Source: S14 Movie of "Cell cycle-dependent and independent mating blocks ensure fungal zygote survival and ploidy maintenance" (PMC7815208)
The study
The authors film nitrogen-starved fission yeast (Schizosaccharomyces pombe) mating, in which two haploid gametes fuse into a zygote, and use mutants to test what the meiotic regulators Mei3 and Mei2 do in zygotes.

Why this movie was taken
To compare cells with and without Mei2 when five nonessential cyclins (cycΔ5), the kinase Pat1 and Mei3 are all absent. Top row: mei3Δ pat1Δ mei2Δ cycΔ5, no Mei2. Bottom row: same background, but the mei2 coding sequence replaces mei3 (label mei3Δ:mei2; "SMS cycΔ5"), so that Mei2 is expressed only after gamete fusion. Left column: DIC. Right column: Scd2-GFP, a scaffold that binds active Cdc42 and marks sites of polarity and growth; it appears in inverted grey, so darker means more signal. Wide-field microscopy of cells on nitrogen-free agarose pads. The printed clock runs from 00:00 to 14:00 h:min, about 10 min per frame (from the frame count). Scale bar 5 µm.

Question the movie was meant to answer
Where is Scd2-GFP over time, and what happens to cell shape, in mating cells with and without Mei2?

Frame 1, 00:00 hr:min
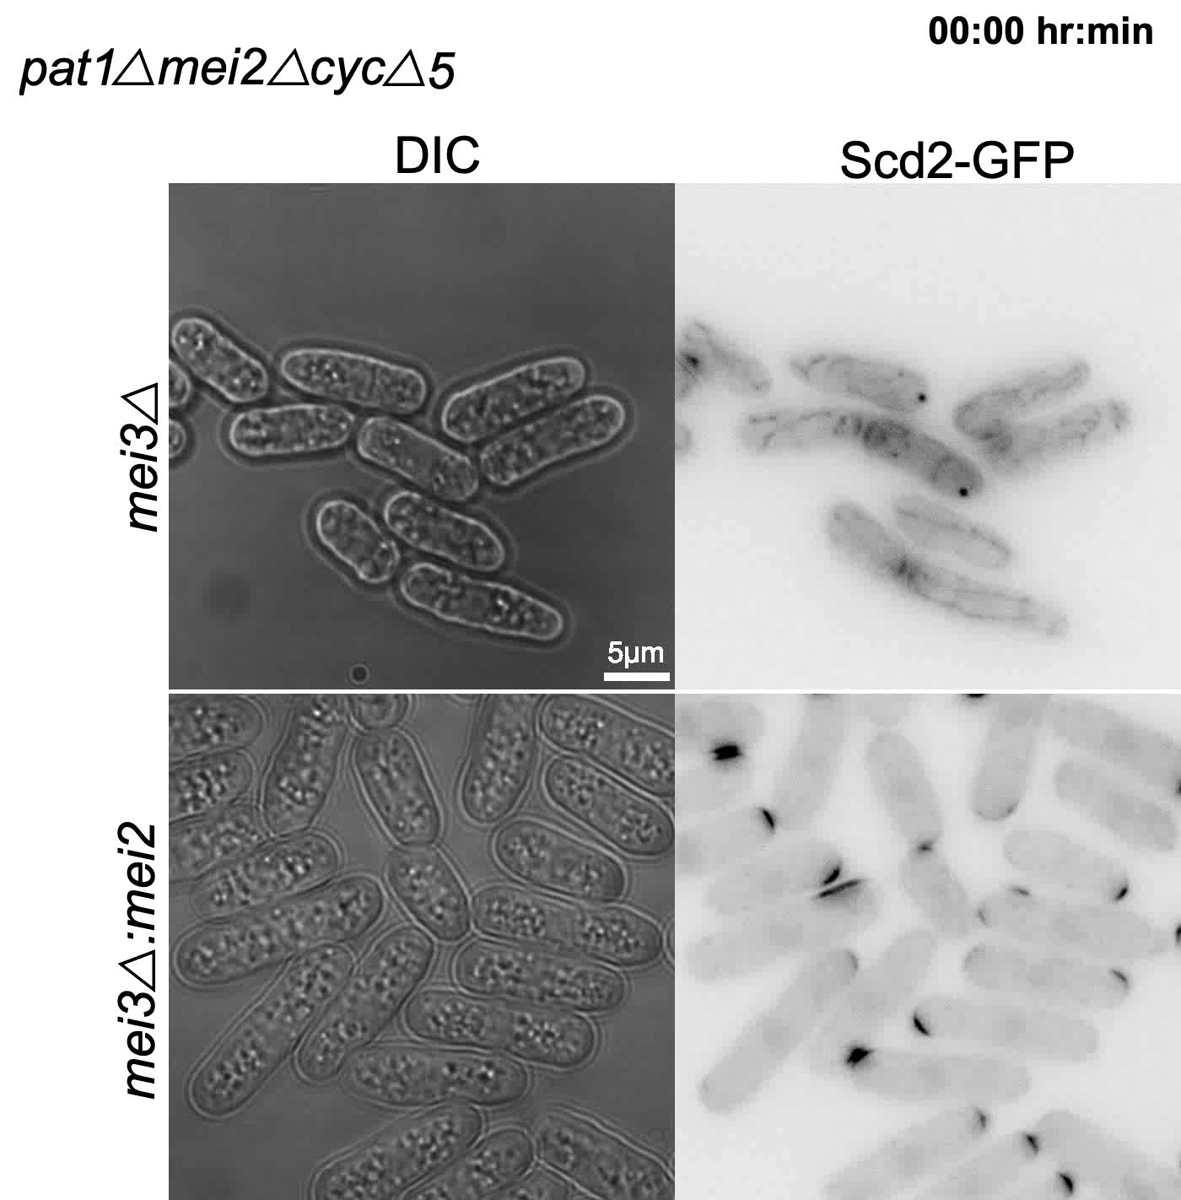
In nitrogen-starved fission yeast, haploid gametes of opposite mating type exchange pheromones, and active Cdc42 with its scaffold Scd2 marks where they polarize, grow toward a partner and then fuse. From other work, the two parental transcription factors combine after fusion and switch on *mei3*. Mei3 inhibits the kinase Pat1, releasing the RNA-binding protein Mei2, which drives meiosis; zygotes normally also stop mating. Both strains lack Mei3, Pat1 and the five cyclins, so restoring Mei2 only after fusion tests whether it can shut down polarity and growth without them.

At time zero most gametes are still separate, short, round-ended rods of roughly 10 µm, without obvious mating projections. In the strain that will express Mei2, Scd2 is concentrated in cortical crescents, mostly at one cell pole, with stronger accumulations at a few contacts, so Cdc42 polarity is already established. Since *mei2* should be silent before fusion, this is probably its Mei2-free baseline. In the mei2Δ strain, two cells have a compact spot near one end, but most signal forms faint threads and mid-cell bars. That is unusual for Scd2; it may be weak signal over mitochondrial autofluorescence, so I would not read this difference between rows as a Mei2 effect.

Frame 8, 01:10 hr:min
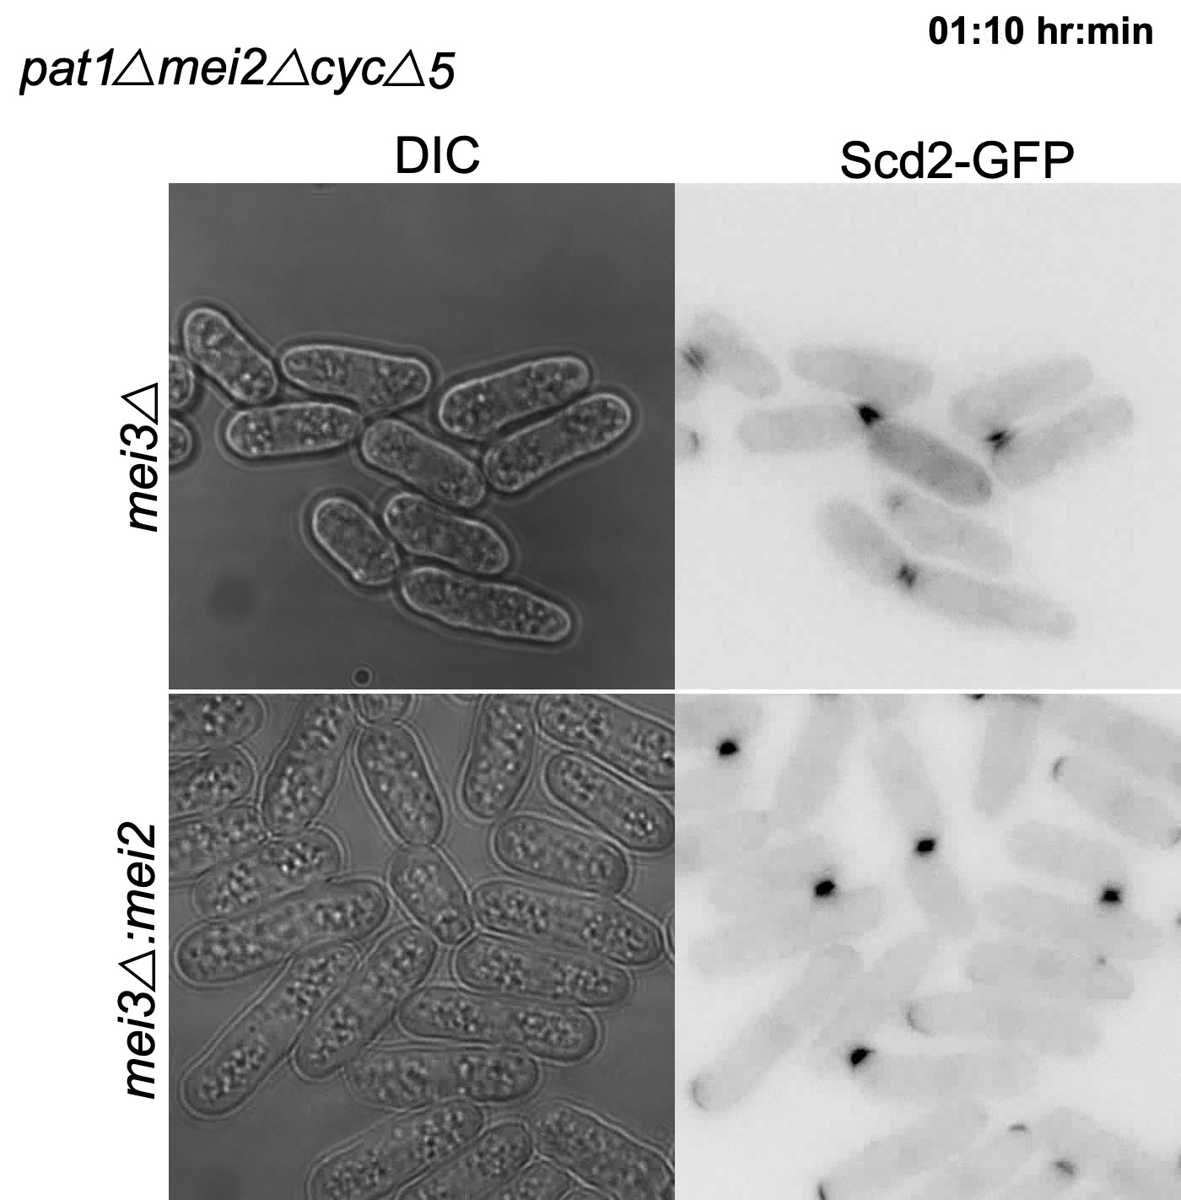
The gametes are now choosing partners: Scd2 zones leave cell ends that face no partner and settle where cells touch. In the mei2Δ strain, the spots at two free ends disappear within about 20 min, and facing patches form where three gametes meet. By 01:10 that signal lies mainly between two of them, the upper cell's new bump and the left cell's tip, and has nearly left the third, which has more cytoplasmic signal than its neighbours; that cell is probably the rejected suitor. Two more pairs also build contact patches. One unpaired cell keeps only a weak patch that shifts along its edge, fitting the exploratory polarity known from wild-type mating, in which local pheromone stabilizes the zone.

In the Mei2-replacement strain, several crescents at free ends weaken or vanish, and facing crescents at one contact tighten into a compact dot, probably building toward a fusion focus. Focus shifted between 00:40 and 01:00, so the dots' apparent jump in strength is unreliable.

Fusion is not evident: partners keep separate outlines, and the extra cytoplasmic signal is not shared. Mei2 is therefore probably still off. The early fading of the threads supports autofluorescence, and both strains now polarize alike.

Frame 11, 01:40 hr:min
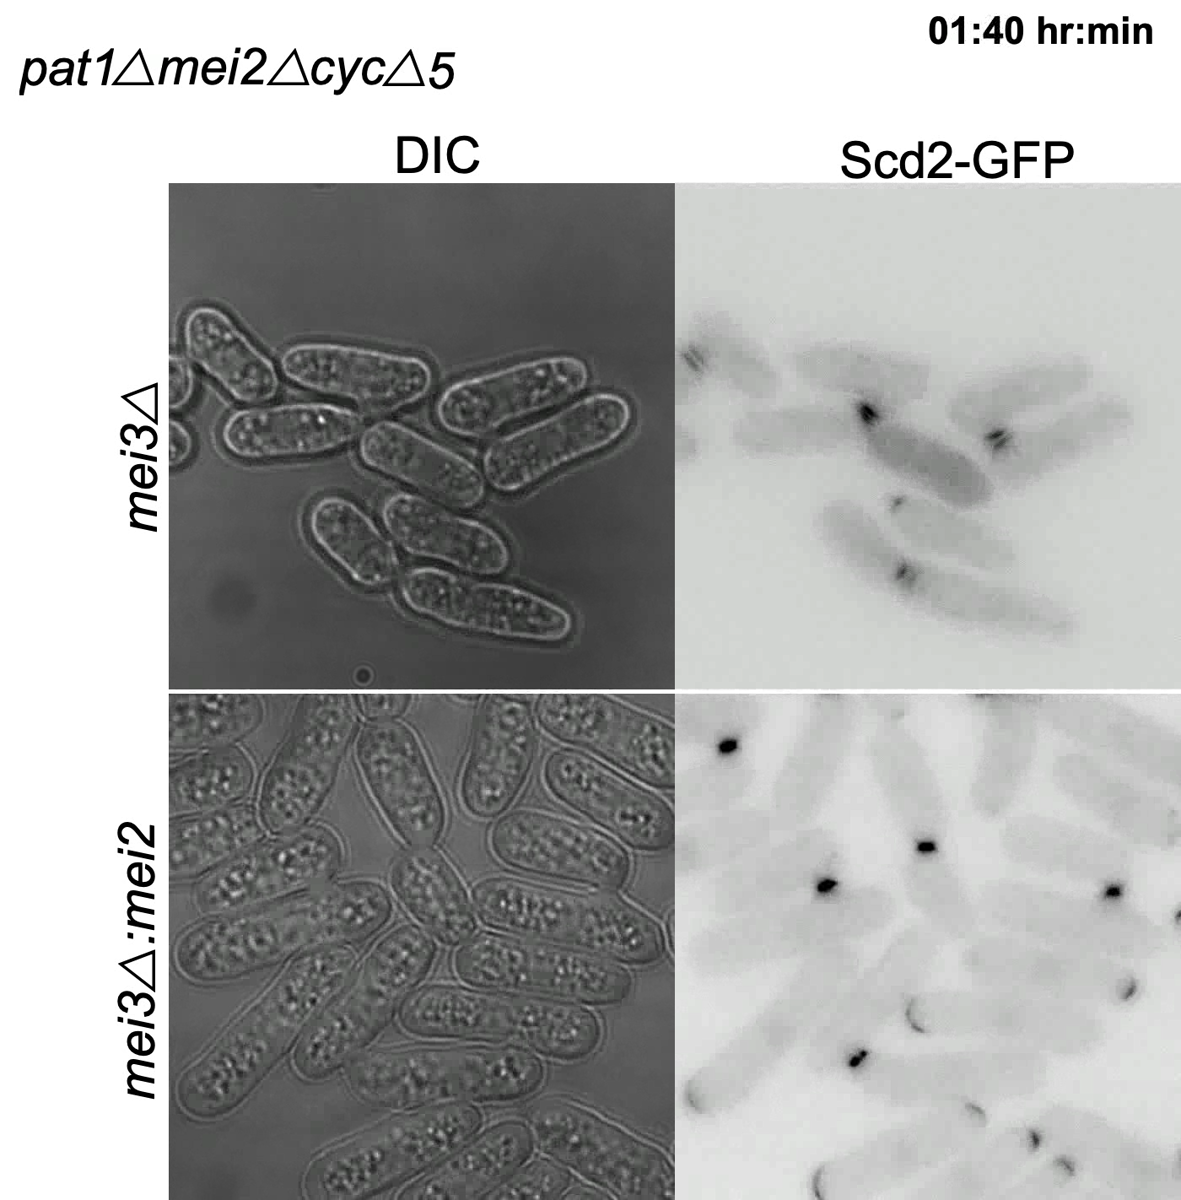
Committed pairs are holding their polarity in place while unpaired gametes keep searching. In both strains, Scd2 stays at the same cell–cell contacts throughout: four in the mei2Δ strain, including one at the field edge, and five strong ones in the Mei2-replacement strain. Facing Cdc42 zones probably stabilize each other through locally released pheromone, as in wild type, and may be concentrating secretion for cell wall removal. Their apparent splitting into stripes follows focus shifts, so it is not loss of polarity.

Uncommitted cells remain dynamic. In the Mei2-replacement strain, some crescents fade while another strengthens at a different free end, and one cell's patch moves toward a neighbour's, leaving two close, facing zones that suggest a new pairing. The lone mei2Δ patch persists weakly.

Fusion still has no clear sign: outlines remain separate, and the mei2Δ gamete with more cytoplasmic signal has shared it with no neighbour. Nothing yet distinguishes the strains by Mei2 activity.

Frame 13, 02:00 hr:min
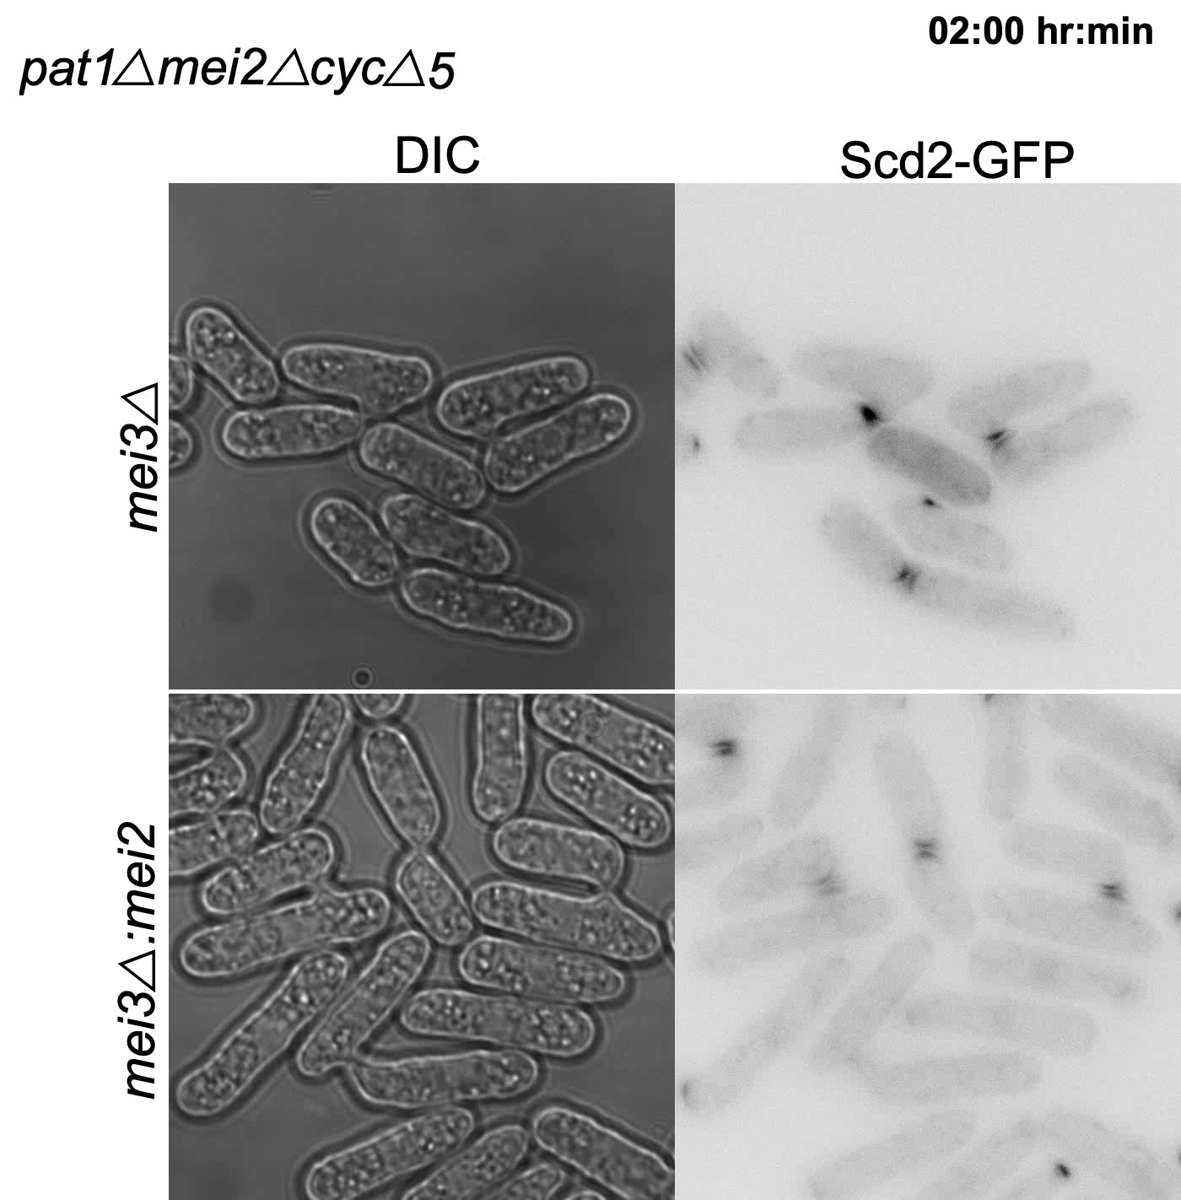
One pair in the Mei2-replacement strain has probably just fused, the first candidate zygote. Its strong contact focus, still present at 01:50, is gone by 02:00, and the two partners now look joined at an elbow-shaped neck. In wild type, Scd2 disperses from the fusion focus once the walls are breached. The image also lost focus at 02:00, but the other committed contacts remain visible as split stripes, so defocus alone is a poor explanation. Ten minutes is probably too soon to credit newly made Mei2; whether polarity returns will be the test.

Elsewhere, pairs keep their contact zones, with short projections bridging some partners. Several free-end crescents in this strain fade, one already by 01:50, while the two facing zones I took for a new pairing reduce to one spot, leaving that pairing uncertain.

In the mei2Δ strain, the unpaired cell's patch moves from its end to the side facing a neighbour and sharpens there, as expected of pheromone-guided exploration. Its established contacts hold, without clear fusion.

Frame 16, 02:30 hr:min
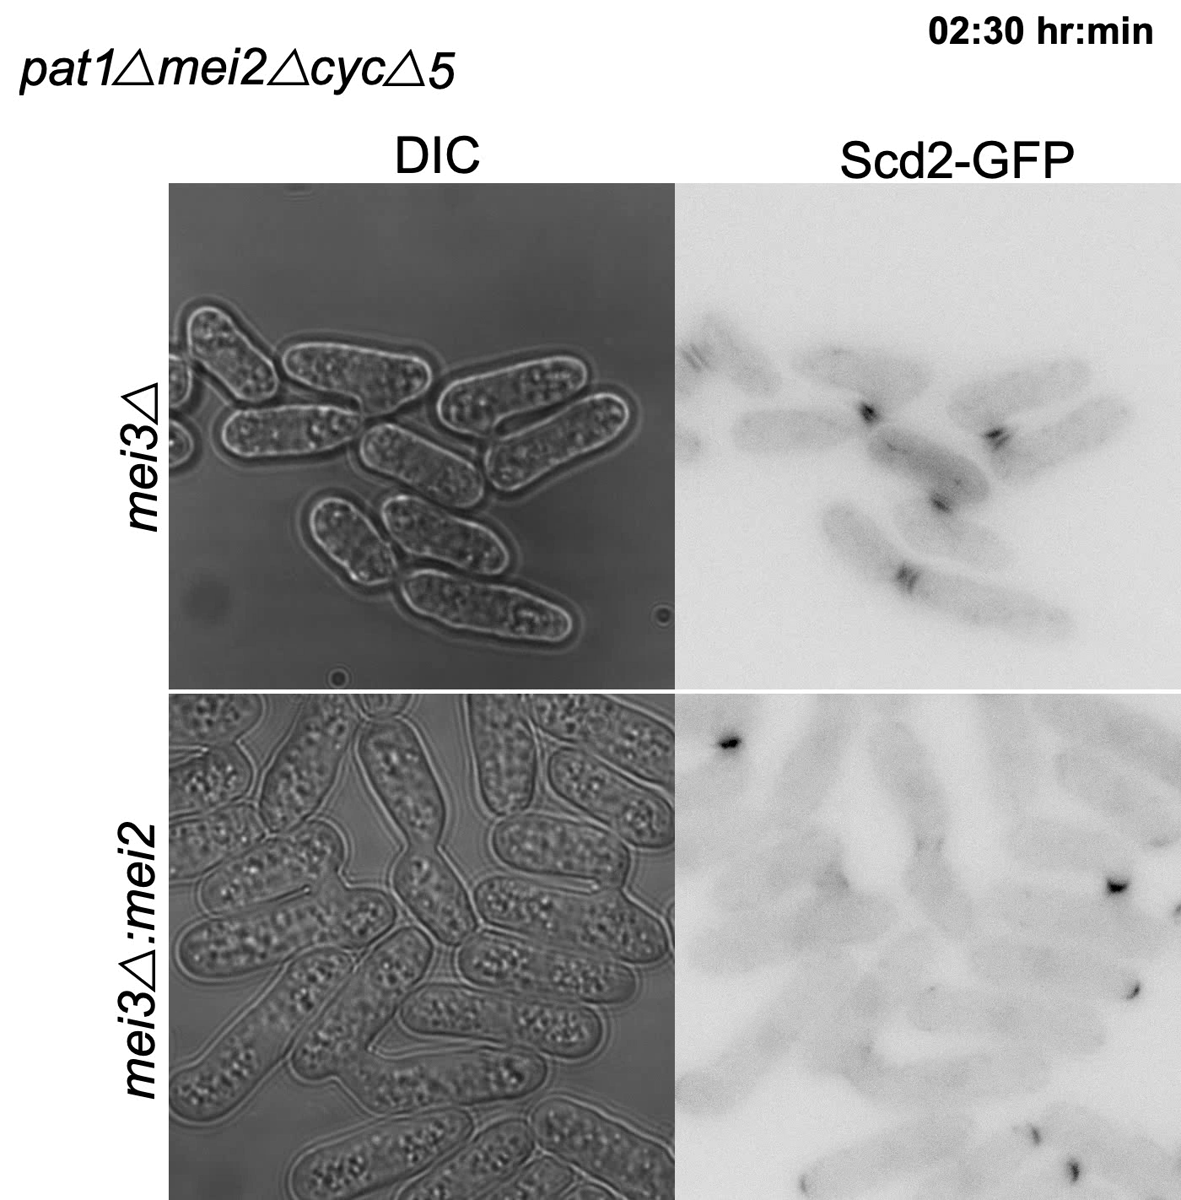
Two more pairs in the Mei2-replacement strain have probably fused. Their contact foci are strong at 02:10, gone or nearly gone by 02:20 and not rebuilt by 02:30, when the partners' outlines look continuous across the necks. Two other contacts are also faint at 02:20 but return as compact foci at 02:30, so defocus explains part of the fading, not the lasting loss. The first candidate zygote has stayed without a patch for 30 min. That fits fusion, but is still too early to credit Mei2 with blocking repolarization. Unpaired neighbours form new crescents at free ends, so nearby gametes can still polarize.

In the mei2Δ strain, the single gamete's patch slides to where it touches the cell with more cytoplasmic signal, fades around 02:20, then strengthens there by 02:30. The three-cell focus at that cell's other end sits between its two neighbours, so the two leftover gametes are probably starting to pair with each other. The extra cytoplasmic signal remains unshared, so they have not fused; the other visible pairs still hold their zones.

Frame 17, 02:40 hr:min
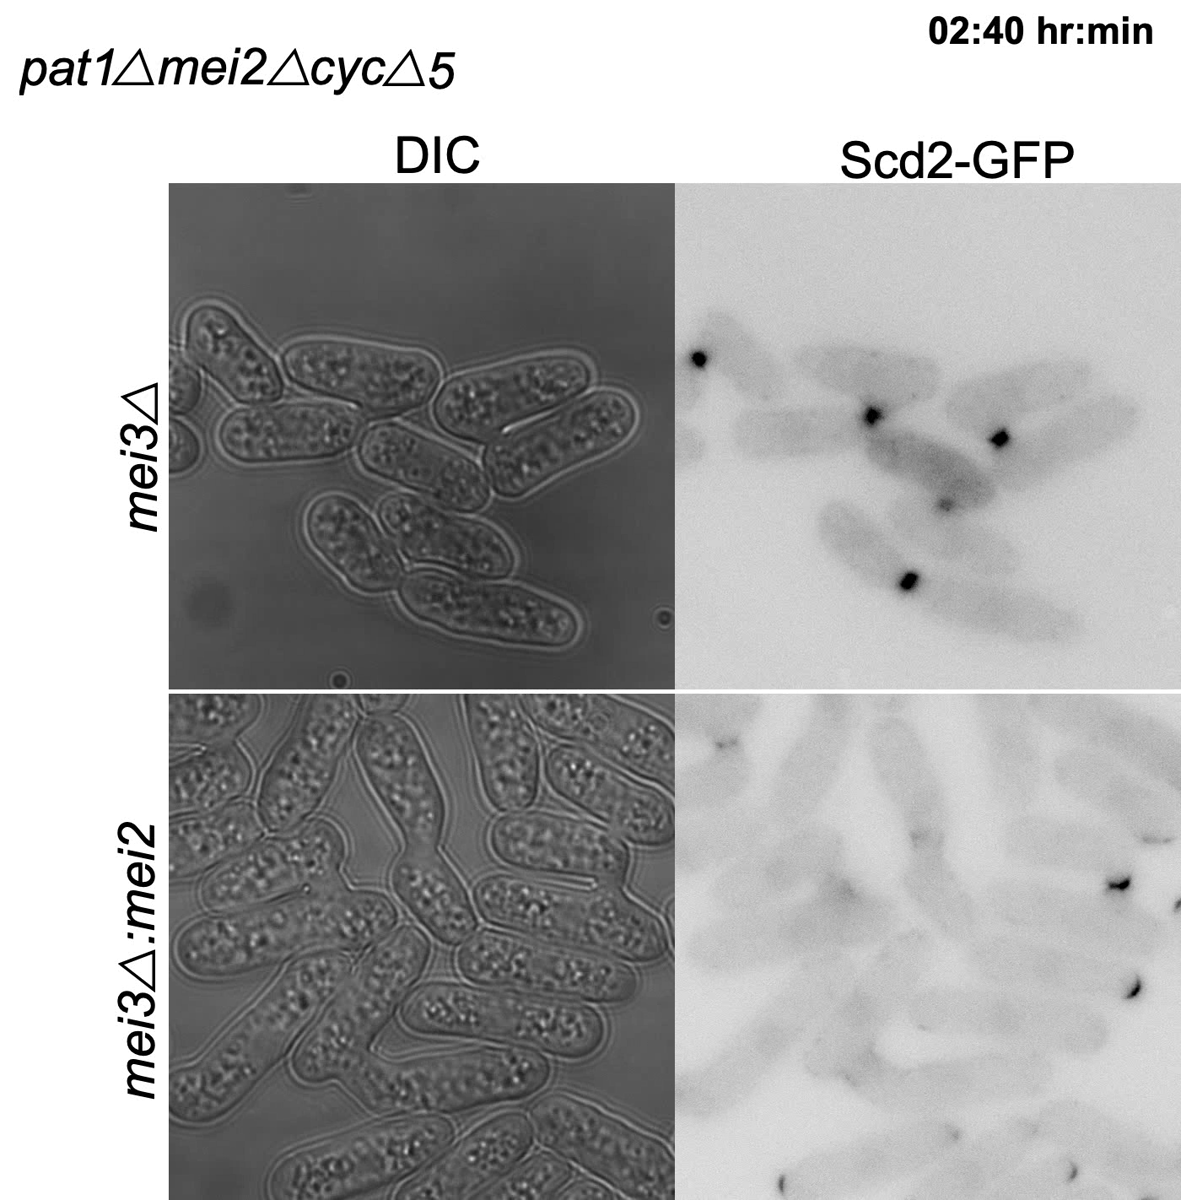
Another pair in the Mei2-replacement strain has probably fused. Its contact focus was strong at 02:30 and is only a faint trace at 02:40, while a neighbouring pair's focus stays strong, so defocus alone does not explain the loss. This fourth candidate still needs confirmation. The three earlier candidate zygotes keep only weak signal around their necks, without a new polar patch, the first now for about 40 min. Unmated cells nearby still build crescents, two of them sharpening at cell tips, so the quiet seems specific to zygotes. Mei2 may contribute, but an unfused-to-zygote comparison in mei2Δ is still missing.

The mei2Δ pairs remain committed, with Scd2 in compact single dots at four contacts, as expected of fusion foci; sharper focus exaggerates their gain. The gamete with more cytoplasmic signal still has not shared it, and its weaker contact with the last single gamete persists, so this late pair lags behind the others.

